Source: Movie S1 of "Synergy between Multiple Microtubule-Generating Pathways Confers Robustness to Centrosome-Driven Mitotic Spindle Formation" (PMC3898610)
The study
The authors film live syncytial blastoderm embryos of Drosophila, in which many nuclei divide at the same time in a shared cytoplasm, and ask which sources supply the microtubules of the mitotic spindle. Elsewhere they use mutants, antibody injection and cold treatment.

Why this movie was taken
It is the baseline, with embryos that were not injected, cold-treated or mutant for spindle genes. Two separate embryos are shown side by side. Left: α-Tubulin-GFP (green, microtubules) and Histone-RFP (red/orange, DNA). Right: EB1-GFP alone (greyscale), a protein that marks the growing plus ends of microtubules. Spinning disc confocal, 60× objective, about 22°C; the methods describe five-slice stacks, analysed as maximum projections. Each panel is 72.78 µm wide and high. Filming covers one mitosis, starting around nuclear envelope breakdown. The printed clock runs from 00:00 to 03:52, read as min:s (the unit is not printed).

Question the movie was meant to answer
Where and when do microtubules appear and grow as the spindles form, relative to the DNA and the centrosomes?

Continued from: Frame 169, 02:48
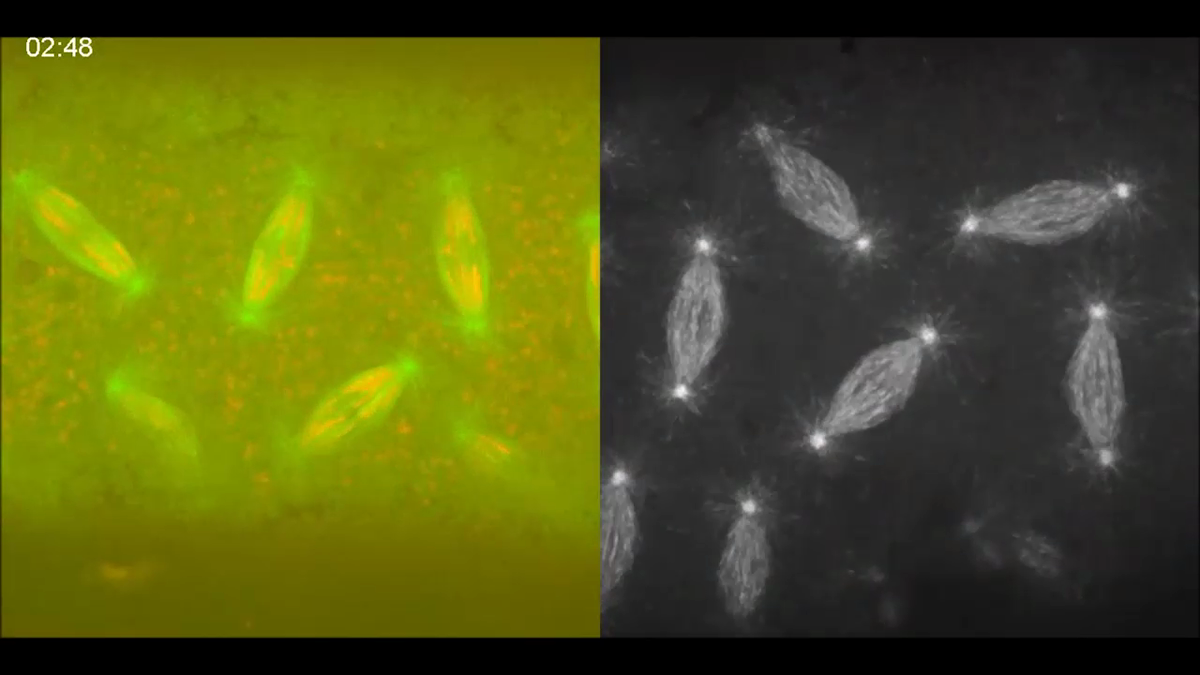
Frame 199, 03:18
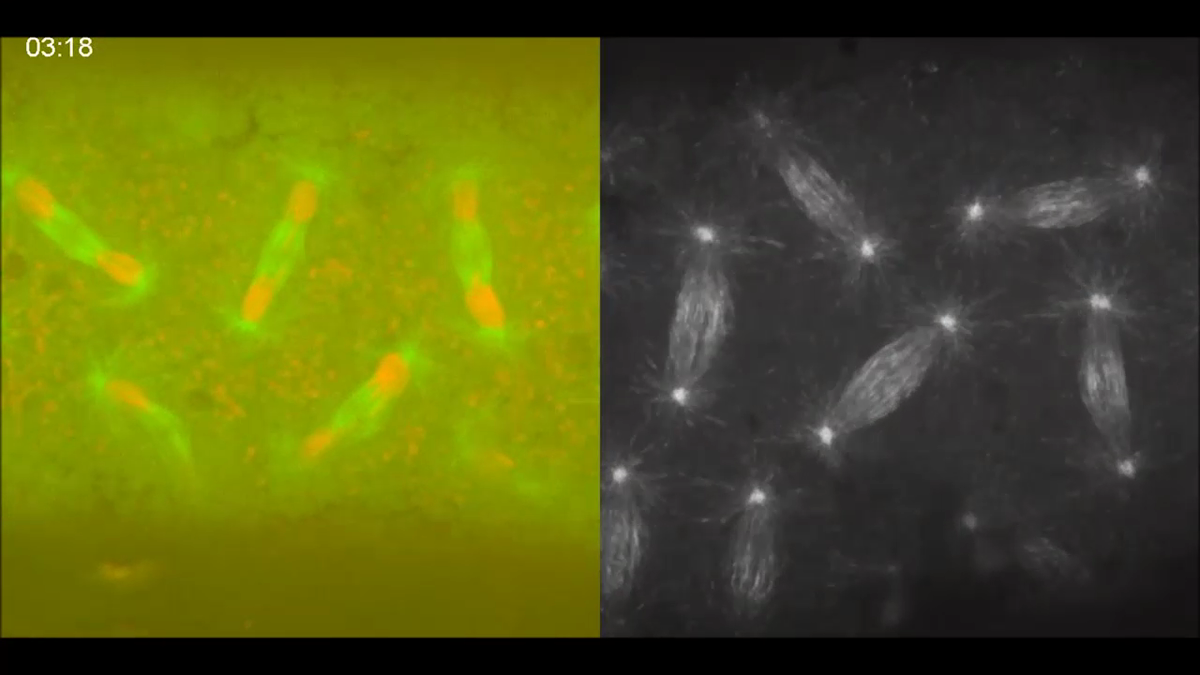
The tubulin embryo has completed most chromatid separation and moved into late anaphase. Its trailing arms are drawn poleward through about 03:08, and by 03:12–03:18 Histone-RFP forms compact masses near opposite poles, about 12–13 µm apart, with tubulin bundles spanning the cleared equator.

Anaphase B is now clear in the EB1 embryo. Its poles barely separate until about 03:04, then move apart at roughly 0.1 µm/s, gaining about 1.5–2.5 µm by 03:18, and this starts as plus ends disappear from the pole-proximal spindle. The rate matches that reported for fly embryos, where cyclin B loss stops flux at the poles and shifts plus ends toward the overlap, so antiparallel sliding becomes elongation (PMC5192431, PMC3080273); flux itself is not visible here. The tubulin embryo's poles gain about 2 µm more gradually.

The EB1 spindle bodies narrow, and between about 03:00 and 03:18 plus ends thin out beside the poles by about half or more while persisting centrally, especially in the upper right spindle: an emerging midzone. Shortened kinetochore fibres and chromatin near the poles could contribute to the gaps. Astral streaks keep lengthening, some reaching several micrometres sideways, consistent with falling Cdk1 activity. Some centrosomes broaden across the spindle axis, perhaps as centrioles begin separating.

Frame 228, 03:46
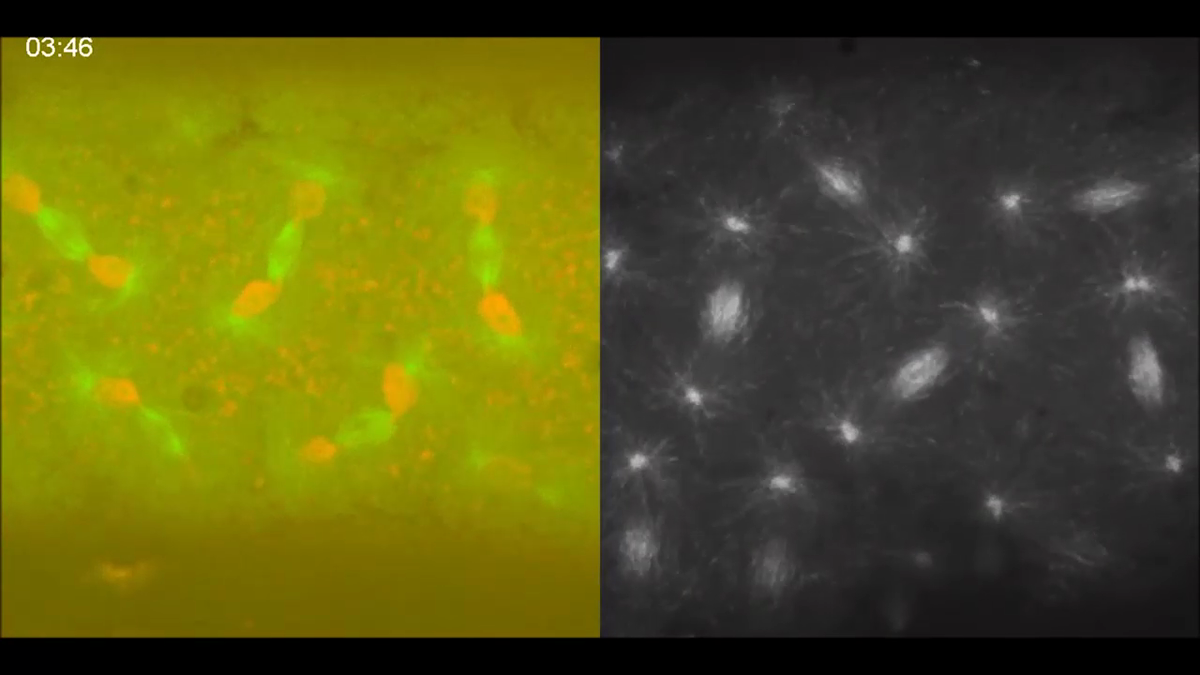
The embryos are passing from late anaphase into early telophase, and microtubule growth is splitting into two domains: a central midzone and the asters. In the EB1 embryo, plus ends beside the poles thin through 03:28, clear gaps open by about 03:36, and by 03:46 the remaining streaks form compact midzones about 6–7 µm long. Their poles separate by a further 1.5–2.5 µm, mostly before about 03:32, so growth becomes confined to the middle while the spindle elongates. In fly anaphase B, cyclin B loss lets interpolar plus ends gather centrally, where overlap crosslinkers and sliding motors act. The gaps probably hold the daughter nuclei.

In the tubulin embryo elongation is ending: poles gain only about 0.5 µm, reaching a plateau near 20 µm by about 03:22. Histone-RFP masses become rounder, with tubulin concentrated between them, consistent with decondensation and envelope reassembly, though no envelope marker is present.

EB1 asters keep the long streaks gained in anaphase but do not clearly extend farther. The upper centrosome of the rightmost spindle resolves into two foci from about 03:24, about 1.3 µm apart by 03:46, supporting the earlier suggestion that centrioles are separating for the next cycle. That embryo's spindles also begin to drift together to one side.

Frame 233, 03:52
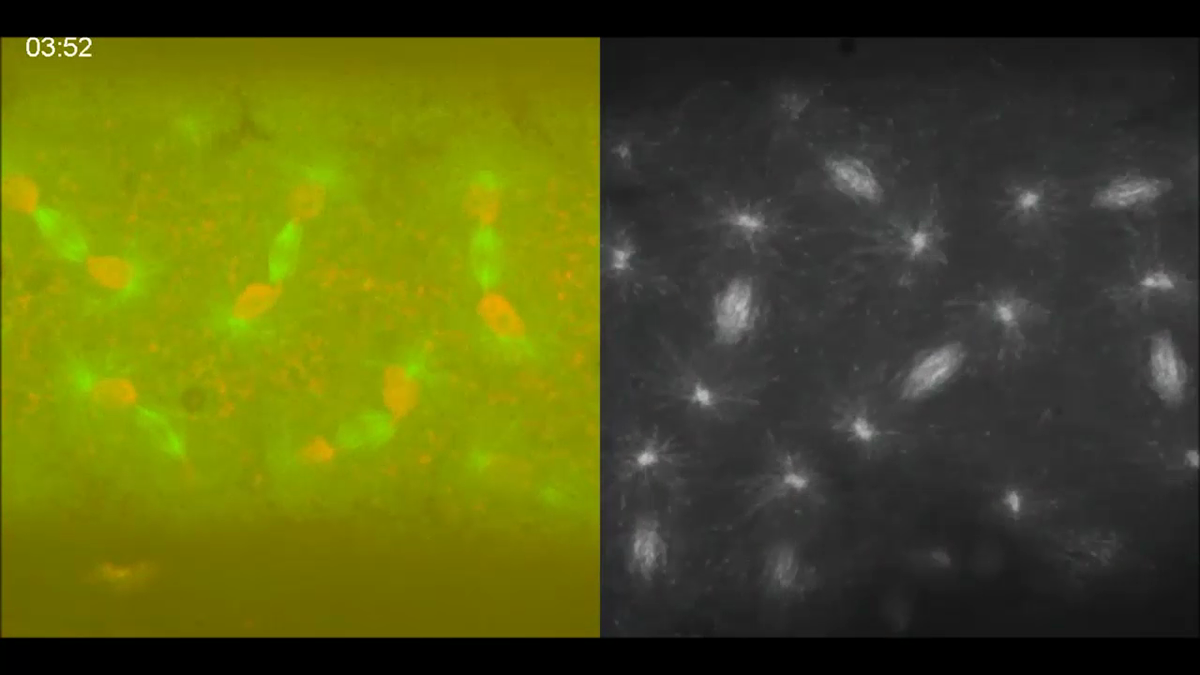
The embryos remain in early telophase over these six seconds, with growth still divided between midzones and asters. In the EB1 embryo, plus ends still fill compact midzones and radiate from the centrosomes, while the gaps between them stay almost empty. Pole separation changes too little to measure. The spindles are carried sideways by about 1 to 2.5 µm, farther on one side of the field, so cytoplasmic or cortical flow probably stretches their surroundings slightly. The tubulin embryo shows no such shift; its Histone-RFP masses stay compact at the ends of tubulin-rich midzones, with no sign yet of nuclear swelling.

The doubled centrosome persists, its foci now about 1.5 µm apart, and others are elongated, consistent with centriole separation for the next cycle.

Across this mitosis, visible growth begins at centrosomes, invades from the poles, fills the spindle bodies, then divides between midzone and asters. EB1 shows where ends grow, not where microtubules were nucleated, so separating centrosomal, chromatin and augmin sources needs the perturbation experiments.

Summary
In a syncytial fly embryo, nuclei sharing one cytoplasm build spindles from stored tubulin and divide nearly together. At 00:00 growth is centrosomal: EB1 asters flank nuclei without internal microtubules, although diffuse EB1 and tubulin already seem to be inside, so the envelope is probably leaky but still blocks microtubules. In the tubulin embryo, slightly ahead, chromosomes are already drawing toward the equator by 00:04 and tubulin cones reach inward by about 00:08–00:14. In the EB1 embryo plus ends enter beside the centrosomes from about 00:12 and reach the middle of the earliest nuclei by 00:22–00:26. EB1 fills most spindle bodies by about 00:52 while asters shrink. Poles move from about 9–14 µm apart to 15–18 µm by 02:02, then separation slows near metaphase, although plus ends keep growing throughout. The tubulin embryo enters anaphase at about 02:16–02:30. Chromatin moves poleward mainly without pole separation, probably as kinetochore fibres shorten, and lies near the poles by about 03:06–03:18. EB1-embryo poles then separate at roughly 0.1 µm/s from about 03:04, as plus ends vanish beside the poles; poles end about 20–23 µm apart. Growth is now confined to asters and central midzones, with gaps where daughter nuclei probably lie. Kinase decline and antiparallel sliding are likely causes, but are not shown.

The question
The movie answers it partly. Where and when growth appears is clear. At 00:00 it is at the centrosomes, outside the nuclei. By 00:32 it has advanced inward from both poles, and no separate chromatin-centred focus precedes it. By 02:02 it spans the spindle body, and by 03:52 it is divided between midzone and asters. The tubulin embryo shows this relative to DNA: spindle fibres flank equatorial chromosomes at 00:32, then form midzones between separated chromatin at 03:52. The EB1 embryo lacks a DNA marker. The movie does not show where microtubules were nucleated, so chromatin or augmin contributions within dense spindles can be neither shown nor excluded.

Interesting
1. Plus ends enter at the poles while a lateral EB1 rim persists, clearest in the lagging upper-right nucleus at 00:32, and diffuse EB1 is already inside before any streak enters. The envelope may become leaky first and open to microtubules only where asters touch it, as in the semi-open mitosis described for fly embryos (PMC4659922). The entry pattern is clear, the cause only moderately likely. Test: image EB1 with lamin or membrane markers and injected dextran, then weaken the asters.

2. Tracked spindles lengthen in two phases: about 3–6.5 µm before 02:02, only 0.5–2 µm until 02:48, then about 2–2.5 µm in the tubulin embryo and 3.5–5 µm in the EB1 embryo. The early phase exceeds anaphase B in the tubulin embryo and roughly equals it in the EB1 embryo. In the latter, fast elongation starts as EB1 disappears beside the poles, matching the fly model in which plus ends gather in the overlap while flux stops (PMC5192431, PMC3080273). The phases and their coincidence are fairly certain, although axial tilt could alter lengths; the sliding–flux explanation is tentative. Test: track poles in 3D with tubulin speckles, and inhibit kinesin-5 or pole depolymerases at each phase.

3. Asters lengthen again from about 02:30 to 03:18, during inferred anaphase, and one centrosome is double from about 03:24, with others elongated by 03:52. This suggests exit from mitosis already prepares the next cycle's centrosomes. Doubling is clear in one case; centriole separation is probable. Test: add a centriole marker and express stable cyclin B.

